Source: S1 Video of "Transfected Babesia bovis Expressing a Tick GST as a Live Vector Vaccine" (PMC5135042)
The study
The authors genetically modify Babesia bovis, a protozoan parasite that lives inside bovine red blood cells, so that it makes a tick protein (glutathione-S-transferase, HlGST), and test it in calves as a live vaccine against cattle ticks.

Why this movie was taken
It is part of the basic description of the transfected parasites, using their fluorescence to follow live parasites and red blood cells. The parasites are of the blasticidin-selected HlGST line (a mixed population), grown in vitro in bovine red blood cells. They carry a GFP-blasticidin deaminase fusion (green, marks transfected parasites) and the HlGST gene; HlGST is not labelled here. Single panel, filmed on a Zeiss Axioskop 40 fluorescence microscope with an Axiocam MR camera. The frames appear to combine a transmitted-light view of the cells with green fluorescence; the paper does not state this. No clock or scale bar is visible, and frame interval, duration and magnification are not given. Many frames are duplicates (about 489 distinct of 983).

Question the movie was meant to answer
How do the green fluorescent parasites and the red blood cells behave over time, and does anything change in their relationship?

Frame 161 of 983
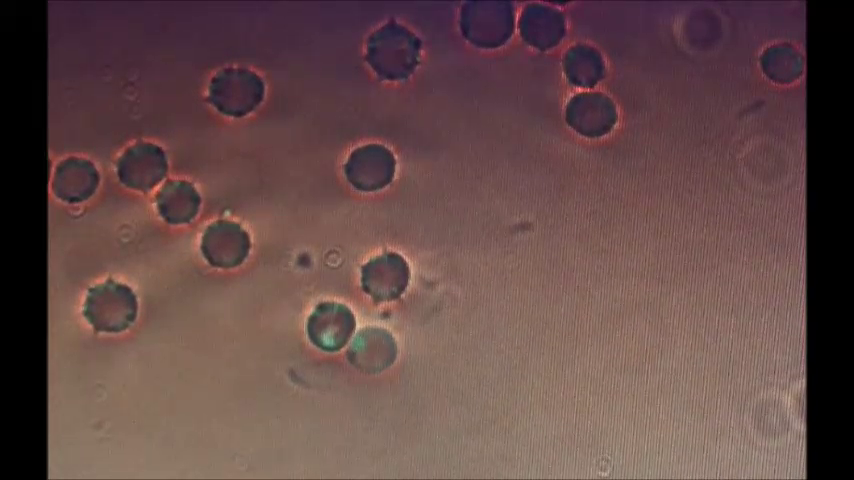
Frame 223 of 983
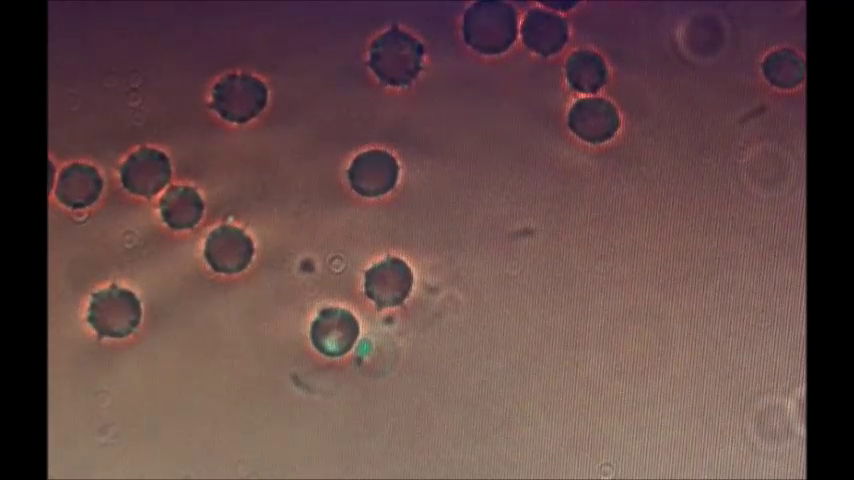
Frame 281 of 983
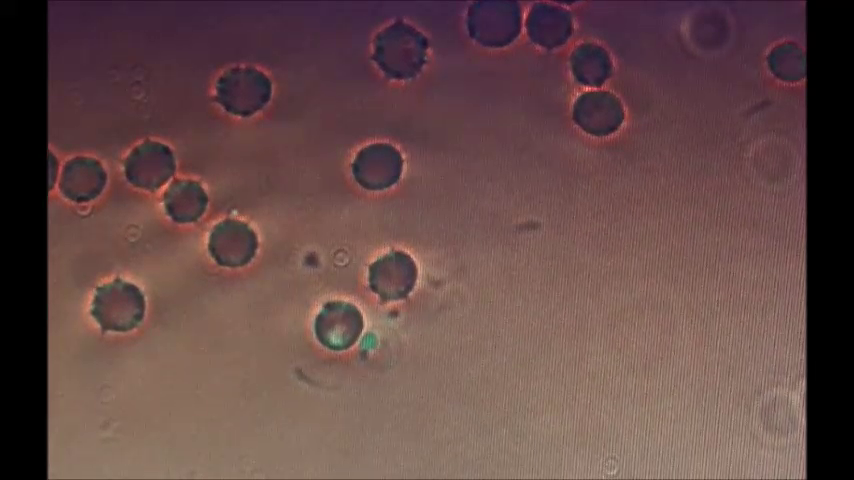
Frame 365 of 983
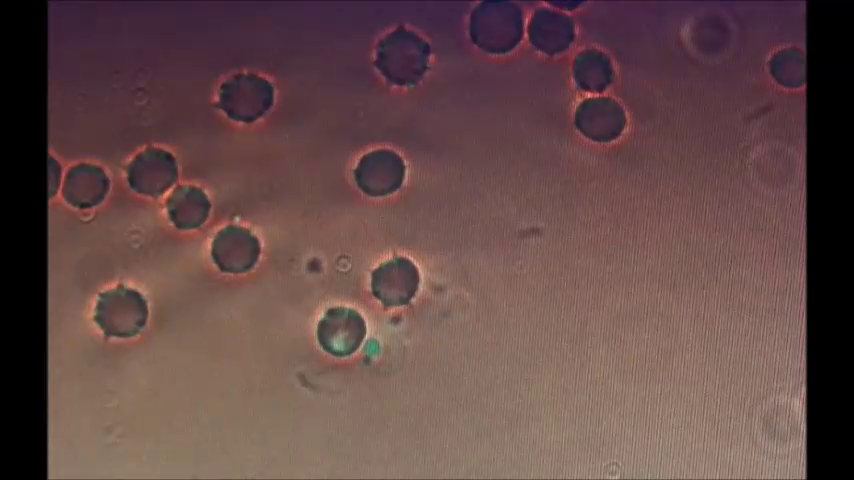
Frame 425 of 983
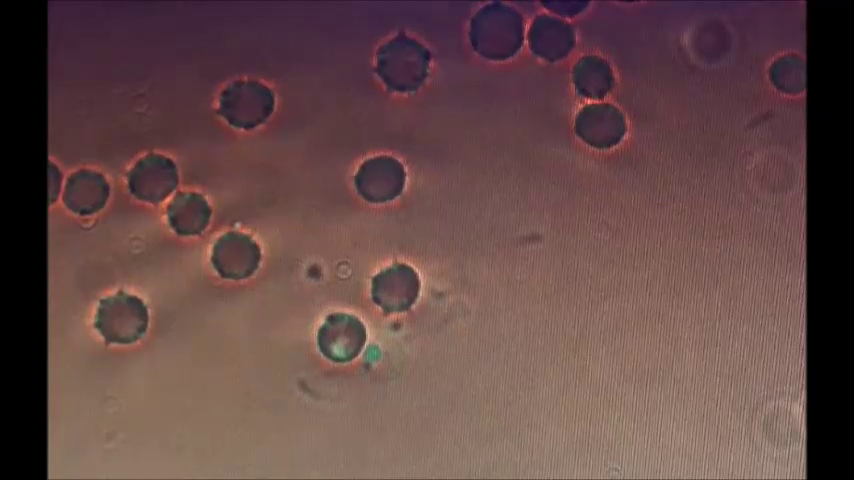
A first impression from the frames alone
Only the two visibly infected red cells lyse, in two abrupt events far apart in the recording. Seen: one infected host is intact at frame 141 and a pale ghost by 161. The other is intact at 869 and a ghost by 891. No other in-focus red cell visibly loses contrast. Earlier notes put about 1% swelling before the second burst and none before the first. Established: red cell contents provide the contrast, and a breached red cell pales to a ghost. Inference: infection makes these hosts fragile, and GFP or haemoglobin photochemistry under excitation may tip them over. Two linked neighbours are not independent samples, so the pattern is suggestive only. The long gap means the same light dose did not lyse both at once.

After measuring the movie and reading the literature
Two parasite-carrying red cells burst; neighbours stayed intact
In one field, both red blood cells holding glowing parasites (2 of 2) lost their contents, about 720 movie frames apart, while 0 of 14 measured cells without a glow did; why they burst was not tested.

The tests that would settle the cause cannot be run: there is no light-off movie, second field, DNA dye, inhibitor or clock. What follows is one field and two events.

Two touching bovine red cells each hold a GFP-positive Babesia bovis, with green excess about twice that of the GFP-negative cells. One begins to pale at frame 152, the other at 875, and each becomes a ghost. Contrast, carried mainly by haemoglobin, decays with time constants of 22.9 and 18.8 frames. So 2 of 2 GFP-positive hosts lysed, and 0 of 14 measured GFP-negative cells did. One edge cell fades slowly by 19% and others gain, so edge values are rough, but none shows a step. Drift and brightness do not explain the events. The observation is confirmed; 'abrupt' fits onset, while emptying takes tens of file frames.

The second host swells 1.5% in radius first; the first only 0.4%, which is marginal. Neither parasite leaves its ghost area, but they differ. Parasite 1 shifts 2.4 px over some 600 frames, close to tracking drift, until the second burst pushes it 4.6 px. Parasite 2 jumps about 9 px at lysis and drifts back while a dark body beside it stays fixed. That may be parasite activity, ghost collapse or changed refraction.

The interpretation is partly supported. Association with infection is seen; fragility, active permeabilisation and photochemistry are untested. The 1 in 120 chance figure overstates the case because the two cells share one site. GFP-negative cells need not be uninfected, since the paper predicts a mixed population, and pale rings present from frame 1 could be earlier lysis. GFP fades to 55%, which fits continuous excitation or focus change. The gap shows one dose did not lyse both together; it does not exclude photodamage.

The source paper already says S1 Video shows 'infected red blood cell lysis' and uses it to verify parasite 'evasion', without numbers or comparison in the passages read; the figures opened hold no time course. The nearest paper opened films GFP-expressing B. bovis rupturing its host, leaving and invading. In B. divergens parasites leave the permeabilised host within seconds, though some are retained. The finding is real but is the stated content of the movie and expected biology. What remains is a caution: lysis is shown, visible exit is not (0 of 2).

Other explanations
1) Light tips infected hosts over. Untested: no light-off movie. For: gradual green fading fits continuous excitation, though focus change could do it; a malaria methods paper lists light sensitivity of schizonts and keeps them dark. Against: about 720 frames between bursts under the same light, which different thresholds could explain. About 0.3.
2) Normal or incomplete egress. For: B. bovis rupture precedes merozoite exit; some B. divergens merozoites are retained; parasite 2 moves about 9 px at lysis and returns, so activity is not excluded, though ghost collapse or loss of haemoglobin refraction would also shift it. Against: B. bovis glides at about 1.2 um/s and B. divergens leaves within seconds, while 0 of 2 parasites leave here, over about 830 and 105 frames. About 0.4.
3) Local damage at that spot, unrelated to infection. For: the hosts touch, and many neighbours are crenated. Against: nearby cell h and other touching pairs persist. About 0.15.
4) The first lysis caused the second. Against: the delay. About 0.03.
5) Focus, drift or splice. Against: neighbours stay sharp, steps are small. Below 0.01.
Remaining weight: mixed or other causes.

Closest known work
Nearest opened: PMC3323635 (passages opened): GFP-expressing B. bovis, infected red cell rupture, egress, gliding and invasion; same species and label, but merozoites leave. PMC5135042 (passages opened): same movie, names infected red cell lysis without numbers. PMC6148197 (passages opened): 265 B. divergens egress events, falling erythrocyte density, some merozoites retained. PMC10002801 (passages opened): B. divergens host rounds, is permeabilised but stays relatively intact, parasites then leave; permeabilisation does not need motility. PMC8379152 (passages opened): B. bovis egress inhibitors. PMC1885441 (passages opened): Plasmodium schizonts sensitive to light. PMC5824807 (abstract opening only): swelling before rupture in P. berghei gametocyte egress. Left as new: only the measurements on this movie (timing, 2/2 against 0/14, no exit seen in 0 of 2 parasites), not a new kind of event.

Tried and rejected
My first draft said both parasites stayed essentially in place; a check shows parasite 2 moved, so that claim was withdrawn. Splice, drift and brightness checks do not explain the events. The first alignment script failed and was rerun. Segmentation missed cells, so centres were set by hand. The left-edge cell gave no values. Edge cells' slow contrast changes were treated as unreliable background. Searches for light-induced haemolysis, Babesia osmotic fragility and haemozoin photosensitisation gave no matching test.

